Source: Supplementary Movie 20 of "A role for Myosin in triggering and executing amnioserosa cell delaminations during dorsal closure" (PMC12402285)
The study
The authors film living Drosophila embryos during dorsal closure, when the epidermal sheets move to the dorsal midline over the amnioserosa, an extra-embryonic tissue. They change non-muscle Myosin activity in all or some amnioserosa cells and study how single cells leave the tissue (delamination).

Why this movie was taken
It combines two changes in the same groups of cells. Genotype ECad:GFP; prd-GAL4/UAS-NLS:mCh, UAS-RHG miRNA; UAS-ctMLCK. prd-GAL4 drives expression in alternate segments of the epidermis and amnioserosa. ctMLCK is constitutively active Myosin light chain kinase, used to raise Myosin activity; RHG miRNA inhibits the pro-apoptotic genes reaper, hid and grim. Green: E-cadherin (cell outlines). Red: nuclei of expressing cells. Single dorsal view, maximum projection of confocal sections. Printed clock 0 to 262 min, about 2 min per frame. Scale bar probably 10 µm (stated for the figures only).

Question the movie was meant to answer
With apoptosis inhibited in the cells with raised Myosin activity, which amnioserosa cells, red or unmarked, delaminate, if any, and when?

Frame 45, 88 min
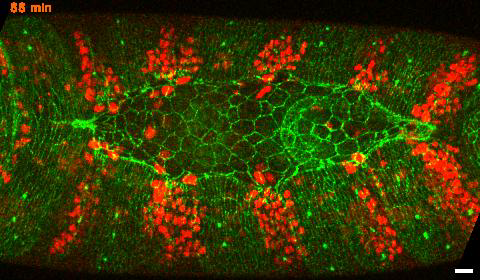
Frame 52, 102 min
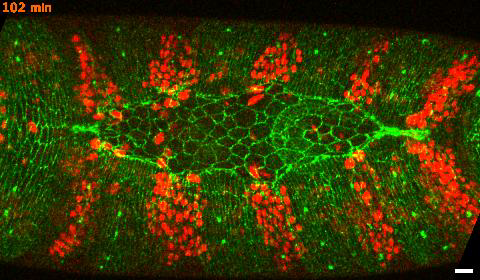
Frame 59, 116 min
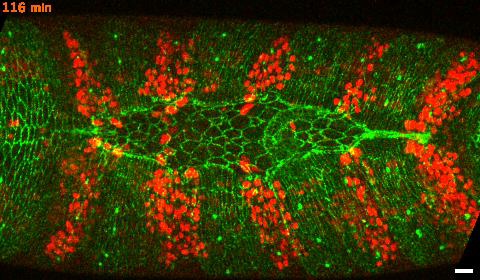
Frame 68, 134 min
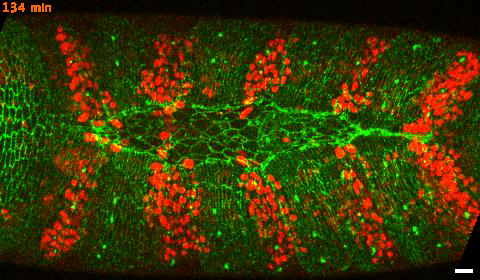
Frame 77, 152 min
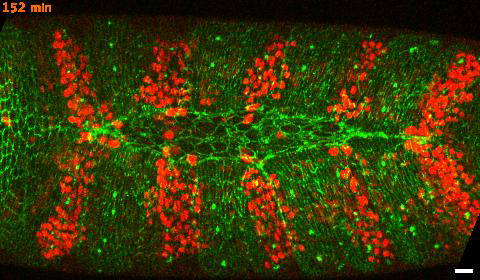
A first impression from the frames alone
A marked cell holds a small, E-cadherin-rich apex for tens of minutes without clearly leaving: possible stalled delamination. Seen: from about 88 min a faint, large marked nucleus sits in a small, tightly outlined apex (roughly 6 µm across) by the margin. Marked nucleus and E-cadherin signal stay together there through 102, 116, 126 and about 134-140 min; the outline is then unresolved but the nucleus remains whole at 152 min. Unmarked cells of about 20 µm² at 116 min closed by about 126-132 min. Inference: raised Myosin activity may still constrict the apex, while lost reaper/hid/grim function blocks the last step. That would separate constriction from exit instead of blocking both. Alternative: ordinary crowding at the advancing edge, with the nucleus only lying near the outline in projection.

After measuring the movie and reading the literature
Small marked cell lingers; stall not shown
One marked cell at the edge of the closing fly embryo keeps a small, strongly outlined surface for about half an hour, but a marked cell in the companion movie without the cell-death block holds one for longer, so the hold is no evidence that blocking cell death freezes a cell halfway out.

What is untested comes first: no measurement here reports Myosin, caspase, depth or crowding, and no movie has marked cells with the death block alone. The cause of the hold therefore cannot be shown from these films.

What is seen is one cell in one embryo. Its faint nucleus can be followed as a single object. Its E-cadherin outline shrinks from about 45 µm² at 82 min to 22 µm² at 106 min and stays at 20-23 µm² in all eight outlines up to 134 min, with repeat traces agreeing except for larger scatter at 134 min. The hold is thus about 28 min, starting later than claimed. It also ends earlier: the ring breaks up between about 136 and 146 min while the nucleus remains. Whether the surface closed or was turned under the epidermis is unresolved.

The same tracing method does follow a cell that closes. In Movie 12 a small cell falls from 53 to 17 µm² over 32 min, passing from 25 to 17 µm² in about 6 min. The cell in question stays below 25 µm² longer than that, which counts in favour of something unlike an ordinary departure. It does not show a blocked departure, because a cell can be small without having started to leave.

The deciding comparison is Movie 12, with the same Myosin activation and apoptosis intact. One marked marginal cell there keeps a closed ring of 21-33 µm² at all twelve sampled times over 72 min. Only one of three such cells could be traced reliably, and it is somewhat larger than the cell in question, so the match is imperfect. In the control movie, marked marginal cells also become small before passing under the edge, judged by eye. With the death block alone, small marginal cells are present too, but were not followed singly. A long hold is therefore not specific to the death block.

The paper already states that Myosin-activated cells have smaller surfaces, uses that to recognise them when apoptosis is inhibited, and reports that none of them left in four embryos (Fig. 6G). The nearest other result is in the pupal notum, where caspase-inhibited cells constrict slowly or remain small. What is left is one unreported single-cell trace.

I conclude that the observation stands for half an hour and that the stall reading is not supported. A constitutively small, contractile marginal cell compressed by the advancing edge is the likeliest account, by inference.

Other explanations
1) Stalled delamination, constriction intact and exit blocked by RHG miRNA: about 12%. For: fall from 45 to 22 µm² over 82-106 min, then flat, and longer below 25 µm² than 1 of 1 measured closing cell. Against: long hold without RHG miRNA; ring lost by about 146 min, before 152.
2) Slow exit completed at about 136-146 min, which would contradict the paper's 'no NLS:mCh delaminating cells': about 12%. For: ring lost and nucleus dims while N3 keeps its green. Against: no rosette or new junction resolved; Fig. 6G does not dot this cell.
3) Outline belongs to an unmarked neighbour: about 6%. Against: ring and nucleus overlap through 86-134 min. For: partial overlap before 84 min, projection only.

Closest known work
Nearest: PMC12402285 (source, opened). Same: small ctMLCK apices that do not leave when RHG is inhibited. Left over: one cell's area trace, with a hold of about 28 min. PMC9233712 (opened at keyword passages): pupal notum; optoDronc plus p35 constricts slowly, hid-RNAi/caspase-inhibited clones include small-apex, tubulin-rich cells. Same: caspase inhibition with small, non-extruded cells. Differs: other tissue, microtubule mechanism, no ctMLCK, quantified. PMC3997421: abstract only, not opened.

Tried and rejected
Single-blob tracking jumped to N3, replaced by a joint fit. Unmarked neighbour near (173,143): 64 to about 40 µm² over 100-124 min, then unreliable, so there is no unmarked closing pace in the main movie, and the first reader's '20 µm² cells closed by 126-132 min' is unverified. Two further Movie 12 held cells: outlines jumped (4-80 µm² and 5-50 µm² across starts) and were discarded. I withdraw my earlier by-eye statement that a marked Movie 12 cell near (185,155) lingered 25-30 min before exit: on enlargement it is unclear which nuclei and outlines belong together there. Even the closing control cell's marking is ambiguous. Fig. S6 image not viewable. Searches found no stalled caspase-inhibited amnioserosa cell outside the source.

